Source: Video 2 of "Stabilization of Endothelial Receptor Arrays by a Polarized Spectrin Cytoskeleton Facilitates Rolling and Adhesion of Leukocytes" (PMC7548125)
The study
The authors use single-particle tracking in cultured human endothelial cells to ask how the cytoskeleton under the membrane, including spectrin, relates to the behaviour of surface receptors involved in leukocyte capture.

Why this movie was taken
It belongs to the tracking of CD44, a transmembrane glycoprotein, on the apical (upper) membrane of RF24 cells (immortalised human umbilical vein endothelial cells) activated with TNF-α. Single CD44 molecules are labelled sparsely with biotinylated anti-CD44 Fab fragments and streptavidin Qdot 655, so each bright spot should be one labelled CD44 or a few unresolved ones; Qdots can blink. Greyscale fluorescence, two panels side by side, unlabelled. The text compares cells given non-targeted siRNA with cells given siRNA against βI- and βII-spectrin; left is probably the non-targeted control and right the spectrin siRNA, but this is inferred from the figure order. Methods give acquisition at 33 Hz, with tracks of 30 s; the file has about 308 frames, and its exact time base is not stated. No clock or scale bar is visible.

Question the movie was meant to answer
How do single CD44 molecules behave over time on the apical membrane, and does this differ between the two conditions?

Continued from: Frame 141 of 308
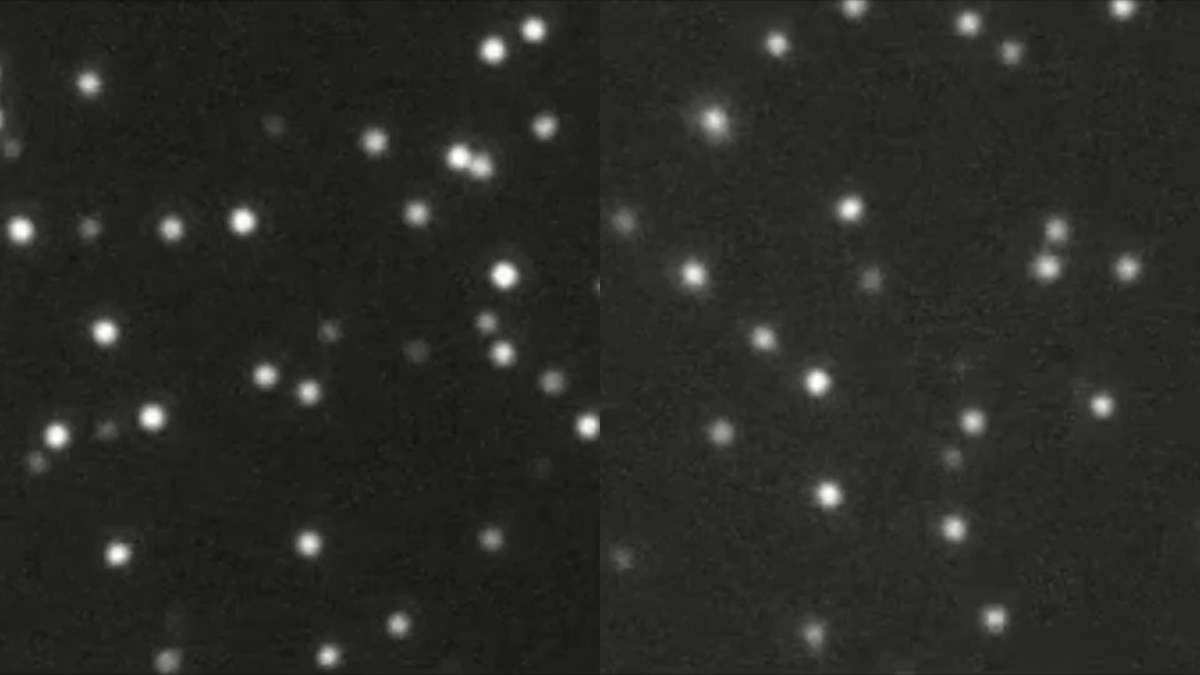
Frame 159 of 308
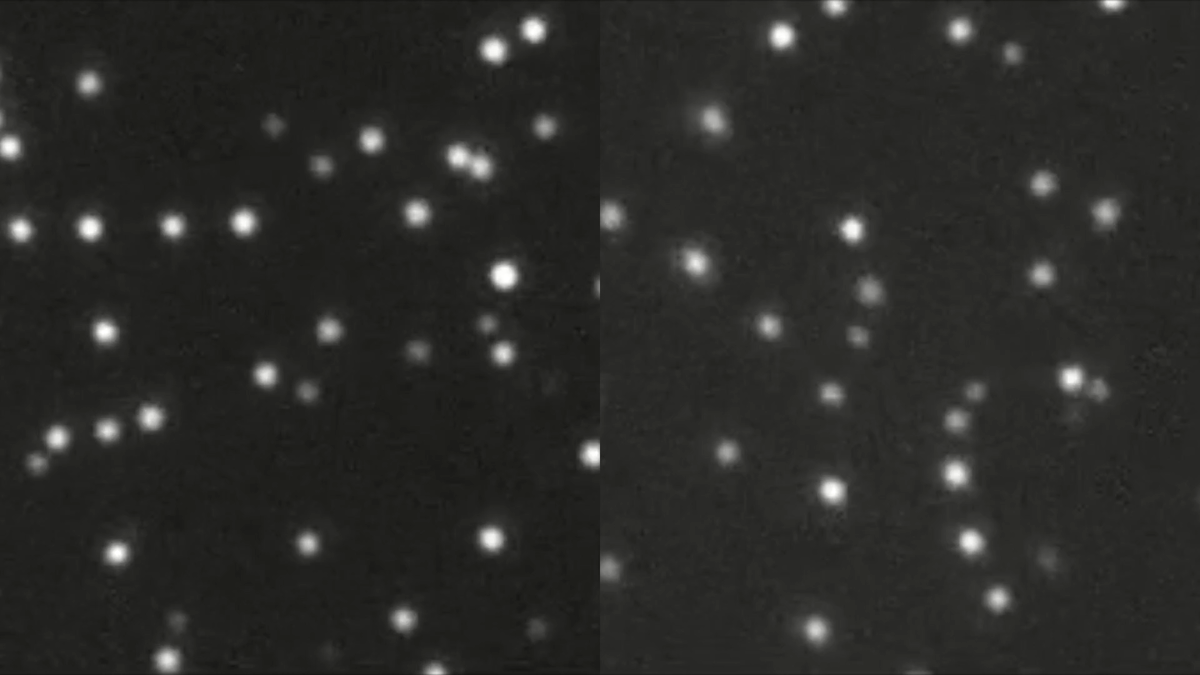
CD44 on the right-hand, probably spectrin-depleted cell again ends a close contact, as expected of chance encounters between diffusing receptors. The upper member of the newly formed pair climbs away in small successive steps, its Qdot dim but followed almost throughout, while its partner stays nearby, leaving them more than three spot widths apart. Their neighbour near the right edge moves about two spot widths. Below, a lone spot is abruptly joined by two others; Qdots recovering from darkness explain this more simply than receptors assembling, and one lights up close to where a label was lost earlier. The molecules stacked further toward the lower edge keep changing spacing. Near the top, a molecule that wandered earlier now holds one site, so roaming CD44 can also be caught here, perhaps by a remaining anchor.

In the left-hand cell, most CD44 stays held while Qdots blink. The molecule at its right edge is an exception: it holds nearly still, creeps slightly, then shifts most of a spot width late on, which is larger than the earlier slips. Release from an anchor or a compartment hop would fit, but whether it is recaptured cannot be seen yet.

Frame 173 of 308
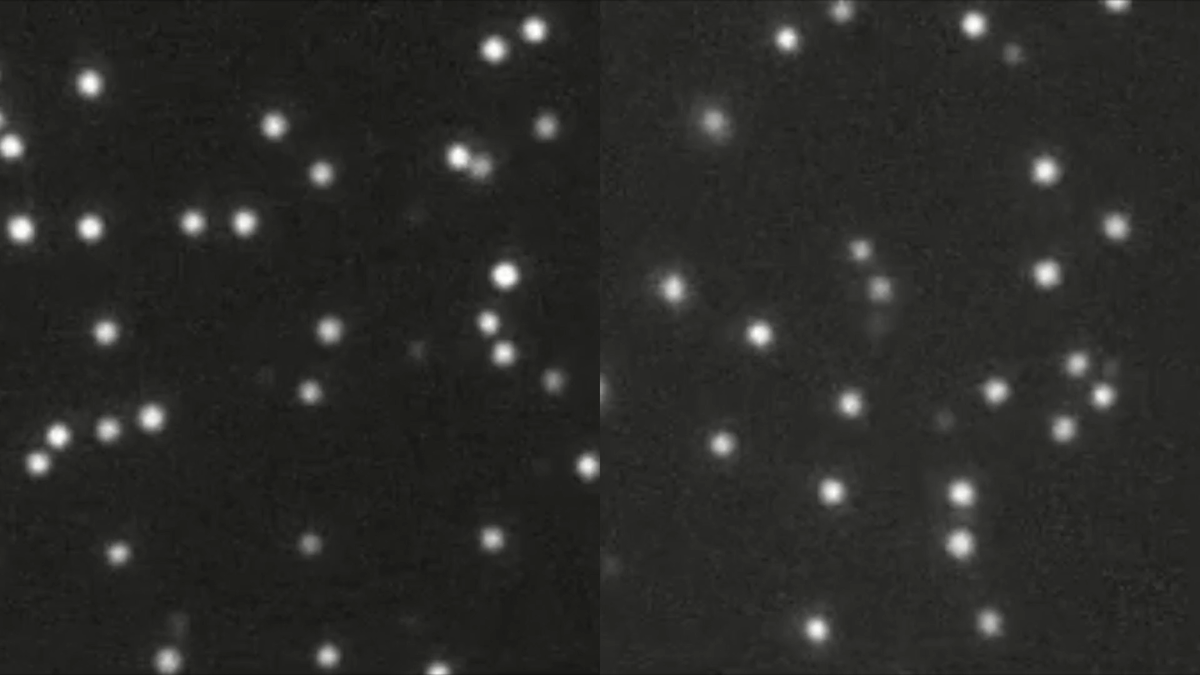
CD44 in the left-hand cell, probably the non-targeted control, again escapes its site briefly and is then held. In the row near the left edge, one molecule creeps toward its stationary neighbour by most of a spot width over several frames, then stops and stays. It is the same molecule that left this neighbour at the start of the movie and has moved and paused since, so the repeated slips belong largely to one receptor. The molecule at the right edge that shifted earlier moves about half a spot width further and then pauses too, so it was probably recaptured or entered another compartment. Other CD44 molecules hold position while their Qdots blink.

In the right-hand, probably spectrin-depleted cell, CD44 moves continually in small, unsynchronised steps. One close pair opens steadily as its upper member moves sideways, while two molecules below approach but remain nearly two spot widths apart. Nearby, another molecule keeps moving as its Qdot dims and recovers. Two CD44 molecules toward the lower edge barely move, so residual anchoring remains possible. The faint spot beside the right-hand pair brightens near where it was first seen, supporting Qdot recovery over receptor assembly.

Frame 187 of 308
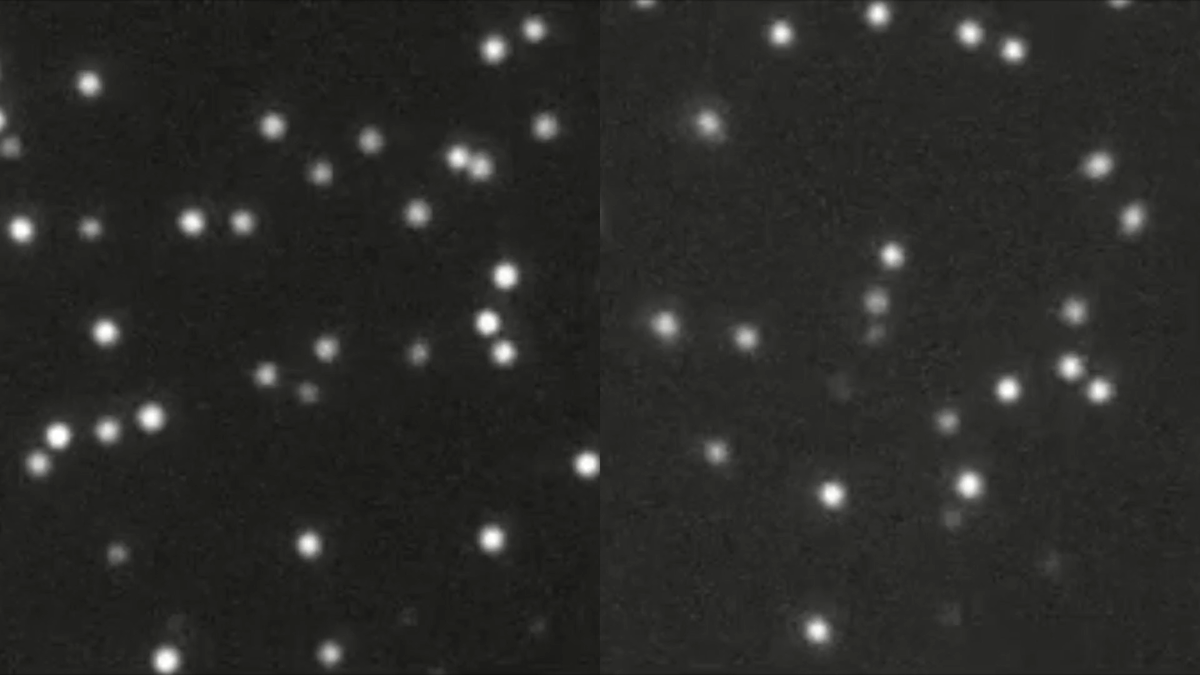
CD44 in the left-hand cell, probably the non-targeted control, makes another brief escape. A molecule near the middle of the field holds its site, shifts just over half a spot width within a few frames, then stays put while its close neighbour does not move. Its Qdot flickers around the shift, so two alternately blinking labels remain possible, but a compartment hop or re-anchoring fits best. The right-edge molecule that slipped earlier now holds its new position, supporting my guess of recapture. Several Qdots light up and keep their sites, as expected of recovering labels on held receptors.

In the right-hand, probably spectrin-depleted cell, displacements are longer and accumulate over many frames. One CD44 dims, recovers and travels almost two spot widths toward the right edge, while the molecule below it heads toward a close pair. Another, near the lower edge, slides sideways by more than a spot width as its Qdot fades. Two other molecules toward the lower edge still scarcely move, so some restraint probably remains.

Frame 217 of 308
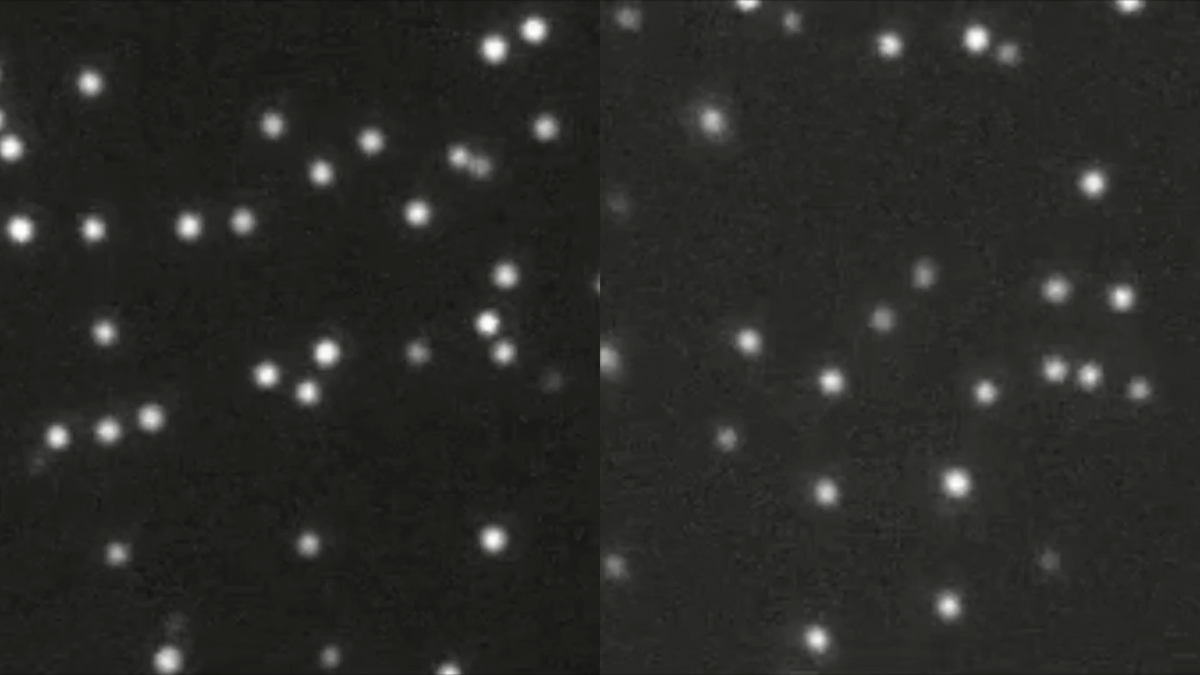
CD44 in the right-hand, probably spectrin-depleted cell shows two kinds of behaviour close together. Near the left edge, one molecule drifts more than two spot widths to the edge of the field, while its neighbour darkens and recovers at almost the same site. Another, near the centre-left, repeatedly vanishes and returns in place, so some CD44 there is still restrained, perhaps by ERM-linked actin. On the right, a molecule dims and disappears for a few frames, and a spot, probably the same one, reappears about a spot width lower and keeps moving down in small steps, about three spot widths in all. Its travel while seen makes diffusion during the dark gap the likely link.

Below it, one spot abruptly becomes a touching pair, turns, and opens to more than a spot width apart. Sudden appearance suggests a recovered Qdot, and the later parting argues against a stable dimer.

In the left-hand cell, probably the control, CD44 essentially does not move. One Qdot near the top goes dark for several frames and returns to the same position, again indicating persistent tethering or tight confinement. The right-edge molecule keeps its new site until its signal is lost late on, probably through blinking.

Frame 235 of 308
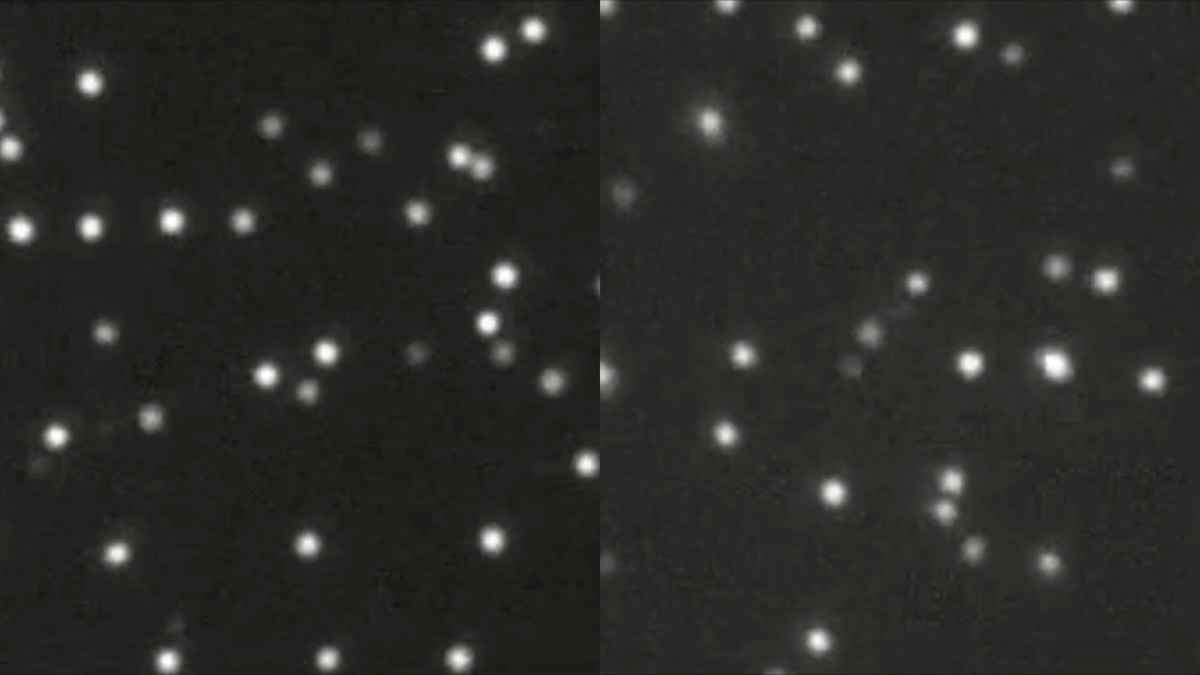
CD44 in the left-hand cell, probably the control, gives its clearest sign yet of a temporarily mobile fraction. In the row near the left edge, the third molecule travels more than a spot width toward a stationary neighbour, slows, then returns about halfway. This goes beyond the earlier half-width slips and fits release followed by wandering within a wider compartment, so "essentially does not move" no longer covers every molecule. Another creeps inward from the lower edge. Almost all others hold their sites as Qdots blink; the right-edge molecule, dark for about 15 frames, lights up again at exactly the site it held before, so it stayed held while unseen.

In the right-hand, probably spectrin-depleted cell, such movement is more widespread. One CD44 moves steadily toward a neighbour near the top; another climbs about two spot widths toward a close pair, its Qdot dark partway. That pair stays in contact, whereas a second turns, tilts and merges into one unresolved spot. Weak association or chance proximity could explain both. Centrally, two molecules approach and part, another transient contact.

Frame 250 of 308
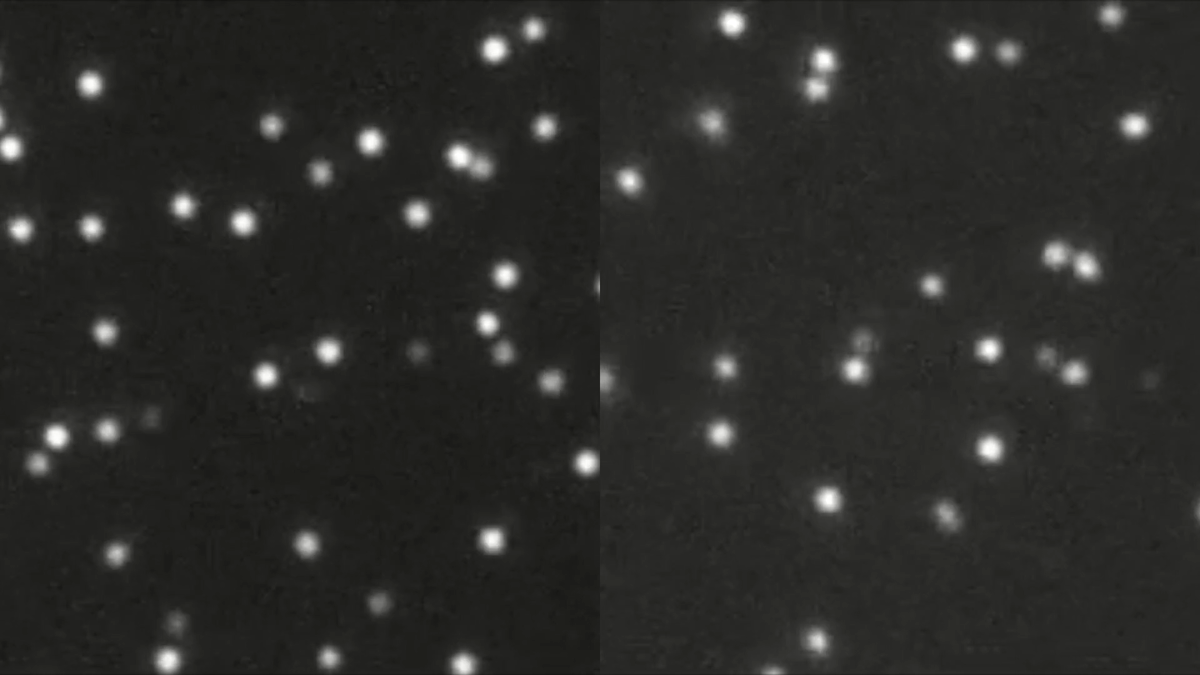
CD44 in the right-hand, probably spectrin-depleted cell exchanges partners readily, as expected of contacts that are mostly encounters during diffusion. The lower pair that had stayed in contact opens steadily: its upper member travels almost two spot widths away, while a third molecule climbs to the one left behind until the two are barely resolved. The merged spot on the right resolves into two molecules that move apart, turn their axis and then close again partway, so weak association or shared confinement remains possible, but not a permanent complex. Two other pairs approach until they touch. A spot below the opened pair flashes on and off at one site, probably a blinking Qdot.

In the left-hand cell, probably the control, the row's mobile CD44 shifts about two-thirds of a spot width early, then pauses, consistent with recapture or entry into another compartment. Its neighbours hold still, and labels that light up elsewhere keep their positions, so immobility still dominates.

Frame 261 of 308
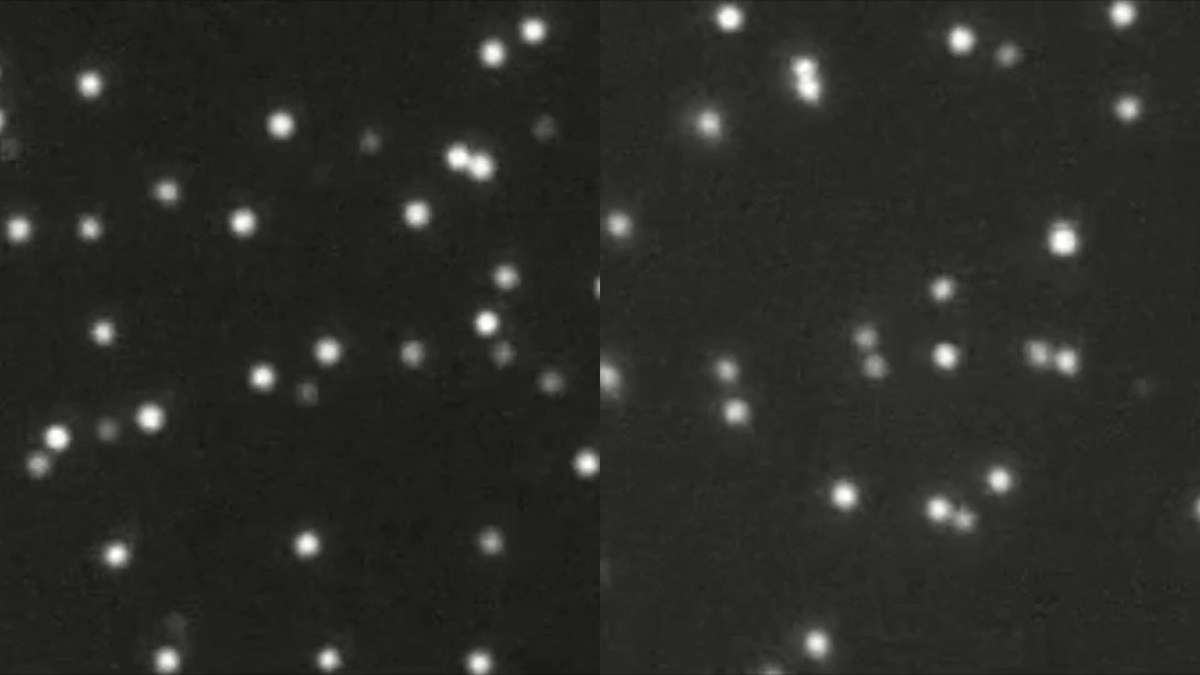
CD44 in the right-hand, probably spectrin-depleted cell keeps accumulating small steps into longer displacements, as diffusion with little restraint would produce. One molecule near the left edge travels well over a spot width, and a central one moves steadily by a similar distance, its Qdot dimming partway. Two contacts look more persistent. The close pair on the right opens, tilts, then merges again, and a pair near the top turns and shifts together by over half a spot width while touching. Weak association or a shared compartment would fit, but so could slow, chance separation. Flashes beside other spots are probably blinking labels.

In the left-hand cell, probably the control, most CD44 remains held. The row's mobile molecule, paused until then, jumps most of a spot width away from its neighbour at the end, while another near the lower edge creeps gradually by more than half a width. The jump fits release or a compartment hop; the creep suggests looser confinement or a slowly moving anchor.

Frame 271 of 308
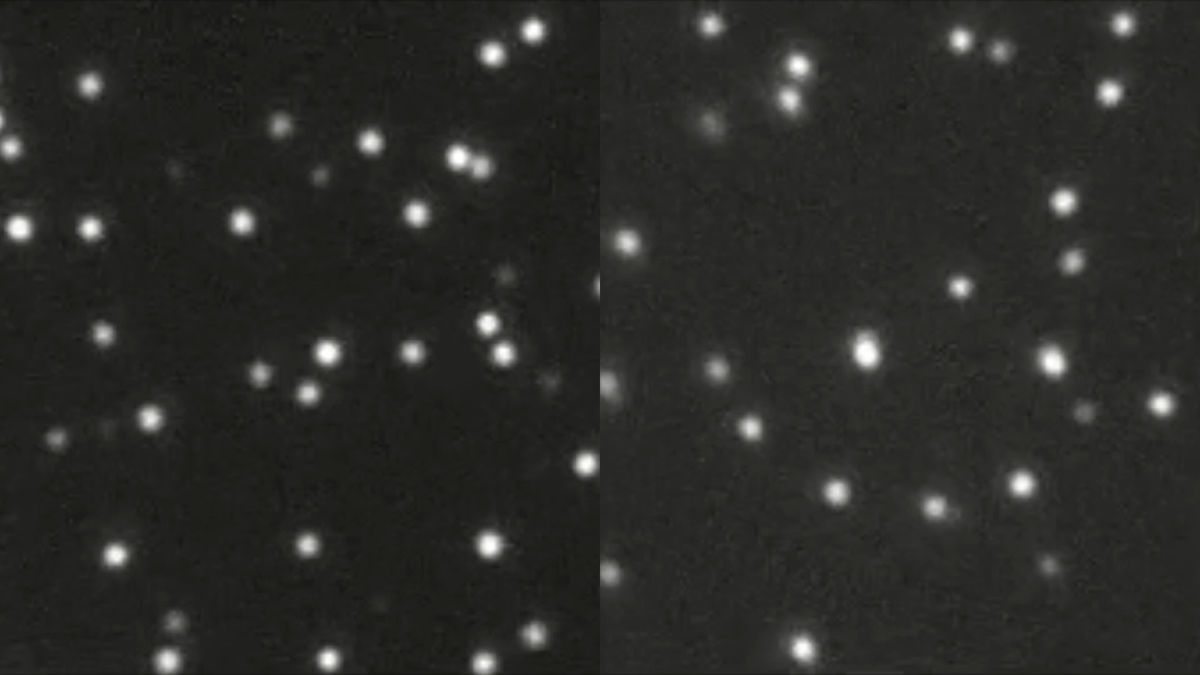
CD44 in the right-hand, probably spectrin-depleted cell goes on making and breaking contacts. The brightest spot on the right opens within a few frames into two molecules, which end about two spot widths apart, so they were overlapping rather than fused. The pair near the top merges and then separates to just over a spot width, weakening its case as a persistent association. Meanwhile two other pairs move the opposite way: the central pair spreads slightly and then closes into one unresolved spot, as does the pair to its right after one Qdot dims. Slow diffusion explains both directions; shared confinement could still delay some partings. A bright central label fades at its site without moving, probably by blinking.

In the left-hand cell, probably the control, the row's mobile CD44 carries on from its jump. It moves nearly another spot width away from the row as its Qdot flickers, then lingers in the upper left, another escape and pause by the same receptor. Nearly all the others hold their sites, including Qdots that brighten in place.

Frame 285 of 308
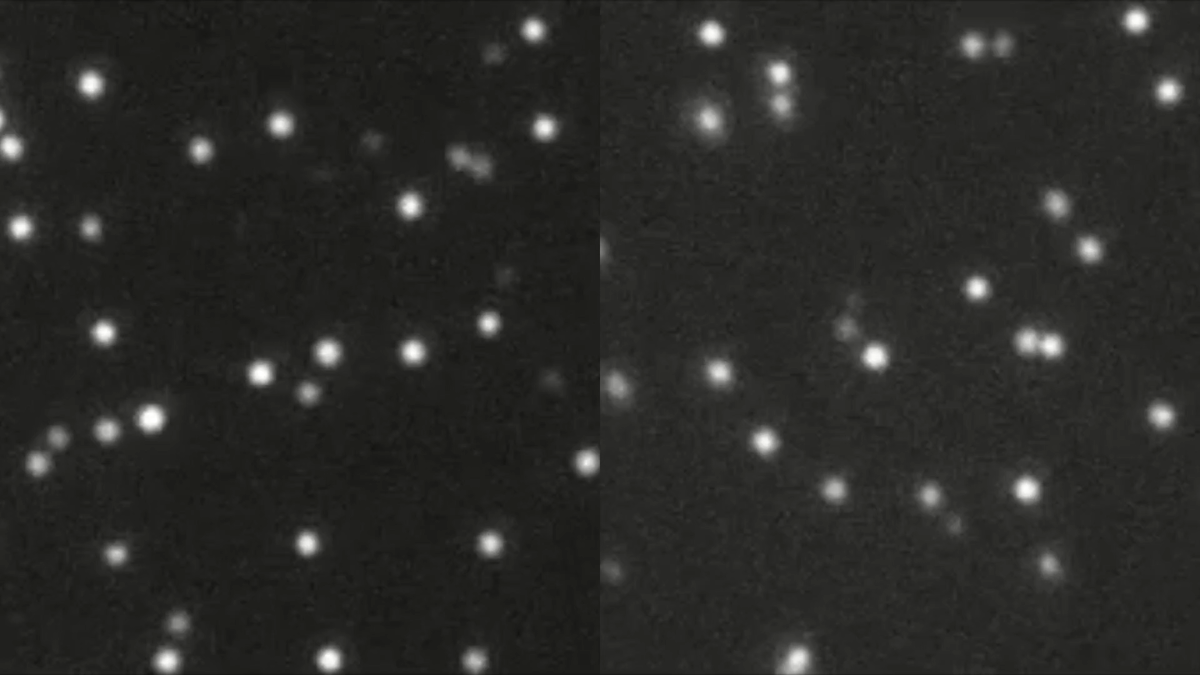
CD44 in the right-hand, probably spectrin-depleted cell again shows both free roaming and lingering contact. One molecule near the top travels about two spot widths toward the right edge in steady small steps, and another slides out past the left edge. The merged central spot opens into two molecules that end over a spot width apart, so that overlap was transient. The pair to its right becomes resolved, dims and recovers, yet stays touching as its axis turns, and the pair near the top remains close while shifting slightly together. Weak association or shared confinement gains some weight for these two, though slow diffusion would also fit.

In the left-hand cell, probably the control, lasting travel remains the work of very few receptors. The flickering CD44 in the upper left, the one that left the row, moves in two jumps with a pause between them, over a spot width in all, then holds. Another shifts under half a width, then holds. Most others keep their sites as their labels blink, so restraint still dominates.

